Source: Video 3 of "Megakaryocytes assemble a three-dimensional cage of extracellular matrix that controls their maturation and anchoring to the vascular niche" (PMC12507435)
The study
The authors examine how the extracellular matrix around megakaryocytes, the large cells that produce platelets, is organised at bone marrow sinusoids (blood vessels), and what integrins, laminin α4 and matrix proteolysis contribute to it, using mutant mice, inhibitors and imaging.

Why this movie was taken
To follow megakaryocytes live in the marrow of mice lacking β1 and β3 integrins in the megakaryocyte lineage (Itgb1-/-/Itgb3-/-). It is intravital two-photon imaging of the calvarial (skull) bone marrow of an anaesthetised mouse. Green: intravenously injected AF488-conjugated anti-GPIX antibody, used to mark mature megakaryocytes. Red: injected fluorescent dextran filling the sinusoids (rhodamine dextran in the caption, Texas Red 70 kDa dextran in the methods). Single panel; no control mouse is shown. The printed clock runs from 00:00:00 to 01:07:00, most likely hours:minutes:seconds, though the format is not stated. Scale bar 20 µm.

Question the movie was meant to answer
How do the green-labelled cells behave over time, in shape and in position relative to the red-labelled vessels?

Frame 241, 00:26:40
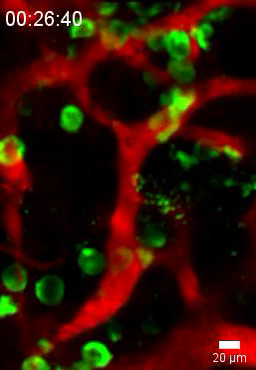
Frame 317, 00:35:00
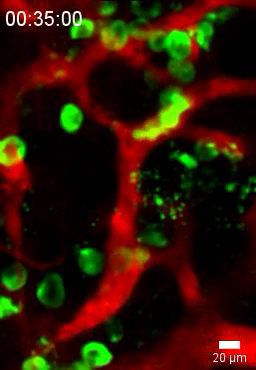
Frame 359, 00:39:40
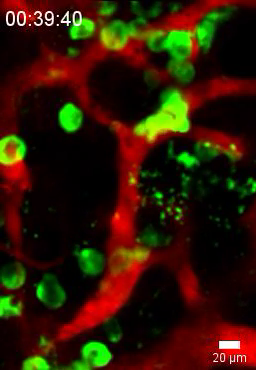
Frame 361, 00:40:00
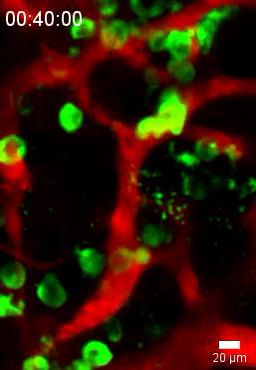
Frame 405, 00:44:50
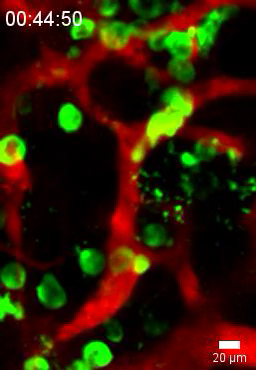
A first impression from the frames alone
The cell's side arm ends on a GPIX-positive wall spot that was there before it. Seen: a faint GPIX spot lies at the corner of the left branch mouth by frame 241, well before the cell reaches it. The tongue bends across the vessel mouth to this corner (frames 473-484), its stub stays there through frame 518, and the trailing corner still points to it at frames 535-539. The spot is still there at frames 541-605. My earlier note treated it as a leftover of the tail, but it came first. With the spot further down the central sinusoid, that makes two pre-existing GPIX-positive sites where the moving cell is held. Inference: wall-bound platelets or membrane fragments could act as sticky posts through receptors other than β1/β3 integrins. The branch corner could also simply be a geometric snag that collects both debris and cell processes.

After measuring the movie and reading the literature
Escaping megakaryocyte pauses at already-marked vessel wall spots
In one mouse lacking two adhesion proteins in its platelet-producing cells, one such cell moving down a marrow blood vessel paused at two wall spots that already carried platelet-lineage label, but it paused just as steadily at six places away from them, so the spots are not shown to hold it.

What cannot be tested comes first. This is one cell in one movie, without depth, ligand stain, receptor block or control mouse. The one test of position that could be run went against the idea: of 8 pauses found automatically along the cell's outline, 2 lie at mapped GPIX spots and 6 do not.

The observation itself holds. A megakaryocyte lacking β1 and β3 integrins moves through a marrow sinusoid. A GPIX-positive spot at the left branch mouth is absent at frames 121-161, appears by 181 and brightens. The side arm first overlaps it near frame 489, about half an hour later, and its tip stays there for about 4.4 min before withdrawing. There is no drift. The spot's later brightness is what its own earlier trend predicts, so it is not debris from the arm.

Two details change the picture. The spot is 6-9 µm across, larger than the smallest puncta in the movie, so a single platelet is unlikely. And a thin GPIX ring, 10-13 µm across, is visible beside it only after the cell leaves; it was either shed or previously hidden.

The second spot gives the better evidence of holding. The trailing tip is pinned there for about 1.3 min while the body moves on, then jumps away, and the spot stays. Of the 8 pauses this one has the largest body movement.

The cause is untested. The first spot lies at a mouth 9-12 µm wide, and the tip is about as close to the branch corner as to the spot. An earlier tongue passed the second spot without stopping; pre-existing green did not predict tail lag along the wall; a third spot, touched only briefly, stopped nothing. I favour geometry with unspecific wall contact (about 65%) over adhesive posts (about 15%).

The paper shows this cell's exit in Figure 4D, but I found no mention of spots, pauses or ring in the passages read, the Discussion or the figures viewed. The nearest known result is luminal anchoring of megakaryocyte protrusions at their exit site (PMC6211653); whole-cell entry can depend on GPIb (PMC5481742). What remains new is a single pinned tail at a pre-marked downstream point. The deciding experiment is z-stack imaging of many released cells, with pauses scored blind against pre-mapped spots and unmarked branch corners, with and without GPIb blockade.

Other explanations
(1) Wall-bound GPIX-positive material acts as an integrin-independent adhesive post (about 15%; spot 2 more plausible than spot 1). For: 2 of 8 pauses coincide with earlier fixed spots, including the one with the greatest body movement; tail stretches and snaps away. Against: 6 of 8 pauses elsewhere; a tongue passed spot 2 unhindered; GPIX label identifies no ligand. My earlier chance estimate (about 4% for 2 of 3) rested on hand-picked pauses and is withdrawn in favour of 2 of 8.
(2) Spot 1 is a small labelled cell or part of a megakaryocyte in another plane, irrelevant to the arm (about 15%). For: 6-9 µm, brightening, red not excluded over it. Against: it lies exactly at the lumen corner.
(3) Spot 1 is debris left by the tail (under 3%): refuted by timing. The ring is new to view and may be a remnant, or something the arm had hidden.
(4) Compression, bleaching or display artefact (under 3%): no drift and persistent object. Global green brightening (reference cell 126 to 237, frames 181-461, near saturation) can inflate apparent growth but not position.

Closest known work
Nearest: PMC6211653 (passages opened): megakaryocyte protrusions anchor to the luminal face of marrow endothelium at the exit site by folded membrane or filopodia-like insertions, and extend and retract in the lumen. Left as new here: one whole β1/β3-null cell pausing downstream at wall points, 2 of 8 of them already GPIX-positive.
PMC5481742 (passages opened): RhoA-null whole megakaryocytes enter sinusoids in a GPIb-dependent way; Vwf-null mice have normal megakaryocyte localisation. Differs: entry and position, not arrest.
PMC12507435 (source, opened): the cell's exit; no wall spots.
PMC3667798 (abstract only): high shear on immobilised VWF raises platelet and proplatelet formation; not in sinusoids.
PMC9745136 (abstract only): circulating megakaryocytes trapped in lung capillaries, a geometric parallel.

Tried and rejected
Leftover-of-tail reading of spot 1: rejected by timing and unchanged brightness trend. Spot present from frame 1: rejected, the early speck is about 8 px away and fades. Pixelwise wall test: no usable support, lag rho 0.002. Automatic pause search: 2 of 8 at mapped spots, which goes against the spots as a general cause. Hand-picked 2-of-3 chance estimate: withdrawn. First arm-tip measure picked up the printed clock and was redone. Tongue-tip values from frame 489 on jump to the main body and were ignored. Not possible here: depth, flow direction, ligand, receptor block, second cell or control mouse.

